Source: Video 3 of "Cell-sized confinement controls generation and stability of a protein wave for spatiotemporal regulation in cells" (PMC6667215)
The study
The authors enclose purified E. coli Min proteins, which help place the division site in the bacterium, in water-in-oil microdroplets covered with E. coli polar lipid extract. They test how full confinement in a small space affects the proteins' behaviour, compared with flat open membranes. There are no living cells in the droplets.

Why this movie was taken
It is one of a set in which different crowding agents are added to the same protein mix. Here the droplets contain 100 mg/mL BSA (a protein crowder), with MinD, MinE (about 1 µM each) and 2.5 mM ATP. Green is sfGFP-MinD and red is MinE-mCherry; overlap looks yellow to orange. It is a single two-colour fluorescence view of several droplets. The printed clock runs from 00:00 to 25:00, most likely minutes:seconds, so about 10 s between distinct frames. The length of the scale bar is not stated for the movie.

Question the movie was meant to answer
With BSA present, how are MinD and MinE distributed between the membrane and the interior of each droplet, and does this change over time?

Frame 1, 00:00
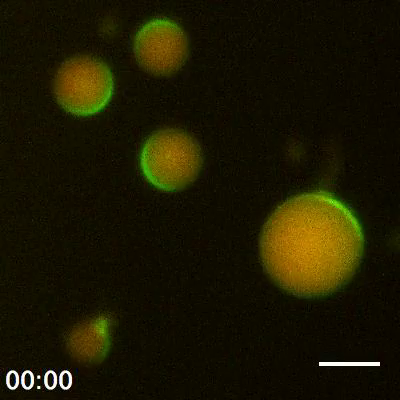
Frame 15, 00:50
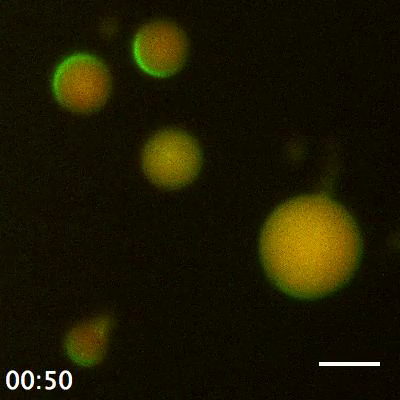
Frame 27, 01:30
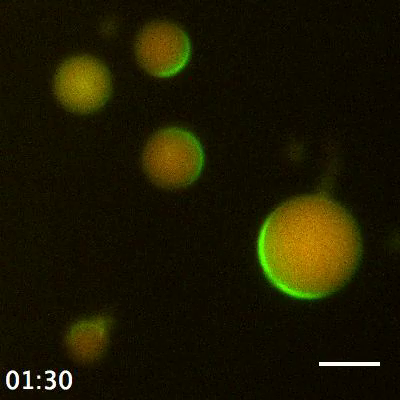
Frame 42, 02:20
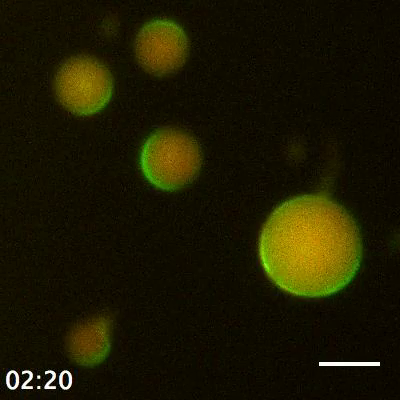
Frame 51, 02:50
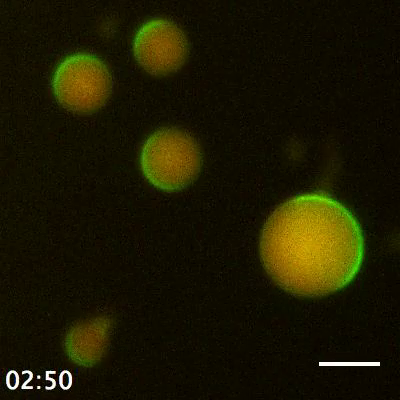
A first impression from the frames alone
All Min cycles slow during 25 min, by different amounts and in both pattern modes. Seen: half-cycles go from about 60 to 70 s (upper-left) and from 67 to 80-90 s (middle). Circling takes about 160 then 240 s (top) and 120 then 150 s (small). Right-side releases in the large droplet are about 3.8, 4.3, 4.7, 5 and 5.5 min apart. Established: MinE-stimulated hydrolysis sets the release rate, and about 2.5 mM ATP far exceeds the micromolar protein turned over per cycle. Inference: a shared cause, such as light damage to sfGFP/mCherry fusions, MinE loss to the interface or oil, or temperature drift, alters the effective MinE:MinD activity. Unequal slowing argues against a pure frame-timing artefact. The slowing turns each droplet into a readout of changing protein activity.

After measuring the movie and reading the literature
Min waves slow mainly by waiting longer
In all five droplets of one 25-minute film the bacterial Min protein rhythm slows by about 20 to 65 percent, and most of the added time is a longer wait before protein returns to a given point on the membrane; the cause is untested.

The cause of this slowing could not be tested with the material available: there is no matched BSA sample with ATP regeneration, no dark delay and no temperature record. What follows separates what is seen from what is inferred.

Min proteins keep a rhythm by MinD binding the membrane, being released with MinE's help, and recharging with ATP. In this movie the rhythm slows in 5 of 5 droplets. Frames are evenly timed. The fitted rise over 25 minutes is 1.22- and 1.29-fold in the two pole-to-pole droplets, about 1.6-fold in the large and top droplets, and 1.43-fold in the small one. The large droplet gives only four intervals. Upper-left accelerates late, whereas top levels off. Size, focus and position change little.

I split each cycle into the time a membrane point is bright and the wait until it is bright again. The wait grows 39-68% in 5 of 5 droplets. Repeating the split with three thresholds and two baselines, the wait holds 0.71-1.28 of the added time. The pulse is not constant everywhere: it lengthens 15-26% in both circling droplets and shortens in upper-left at higher thresholds. Pulse height drops by about a third or more in 4 of 5 droplets, while total green falls 9-14%.

The inference is that MinD mainly returns to the membrane more slowly. The first reader's emphasis on MinE-driven release is less favoured, but could contribute in circling droplets.

Other movies agree in part. In Video 6, with untagged MinD and MinE and little bleaching, late periods lengthen in 3 of 3 droplets, although 2 of 3 rotate faster overall because their mode changes. In Video 9 the single droplet first speeds up, then slows while circling. In Video 7, with ATP regeneration, 0 of 3 slow, but over only about three cycles and in another crowder. These results weaken bleaching of tagged proteins and leave ATP:ADP decline, inactive MinD, light-made radicals and slow pattern change open. Temperature would require about 5-12 K of cooling, using the activation energy in PMC9177070.

The source paper prints these droplets' 25-minute kymographs in Figure 1D, without a remark on slowing in what I read. Figure 1 supplement 1, the Video 6 condition, covers only 100 s. The nearest published case, PMC6823393, shows a liposome whose Min pulses lose frequency and amplitude over time. This is therefore a new case of a known kind. What remains new is modest: the same drift with purified proteins in five droplets and two modes, carried mainly by the wait.

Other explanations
1. Light damage or bleaching of tagged proteins (about 18%). For: 8-14% fluorescence loss; Video 9 loses 15% green and slows. Against: Video 6 slows with untagged MinD/MinE and green change under 2%. Light-made radicals not excluded.
2. MinE loss or weaker MinE-driven release (about 13%). For: pulses lengthen in 2 of 2 circling droplets. Against: red falls no more than green, no lengthening in UL or middle.
3. Slow change of the pattern itself, without protein ageing (about 18%). For: Videos 6 and 9 change mode, the large droplet's path shifts. Against: UL and middle keep one mode and still slow.
4. Temperature drift (about 5%). With 7.0 kcal/mol (PMC9177070), x1.22-1.6 needs about 5-12 K cooling (inference); UL and top, near-equal radii (23.4, 22.9 px), slow x1.22 and x1.6. Temperature not logged.
5. Shrinkage or defocus (about 5%). A check shows little change, though top shrinks most (-2.6%) among strong slowers; large does not shrink measurably.
6. Frame timing (under 1%): checks.

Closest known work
PMC6823393 (opened, passages) is nearest: Fig. 4c, a liposome with pulsing Min waves 'whose peak sharpness, frequency, and amplitude decrease over time'. Same: cycles slow and weaken in a closed compartment. Differs: Min proteins made by gene expression, pulsing mode, one liposome shown. Left as new: several droplets with purified proteins, pole-to-pole and circling modes, and the pulse/gap split.
PMC9177070 (opened, parts): same droplet system; mode depends on MinE:MinD, salt and temperature; periods 93 s travelling, 54 s standing. No period drift in the parts read.
PMC5217063 (opened, passages): periods follow temperature; no drift found.
PMC7842281 (opened by keyword): protocol, no drift found.
PMC2749335 (abstract only): cations lengthen MinD periods in cells; different cause.

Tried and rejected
Uneven frame timing; shrinkage, drift and focus; bleaching of tags alone (Video 6); radius as the only sorter of slowing (UL against top). Pulse-constant claim tested at three thresholds and two baselines and narrowed: it fails in 2 of 2 circling droplets. Video 6 pulse/gap splits are too noisy; one droplet's fitted gap even falls (74->51 s) through its mode change. In Video 9 the pulse grows 51->60 s and the gap 93->131 s. Literature searches found no direct report of this drift with purified proteins.

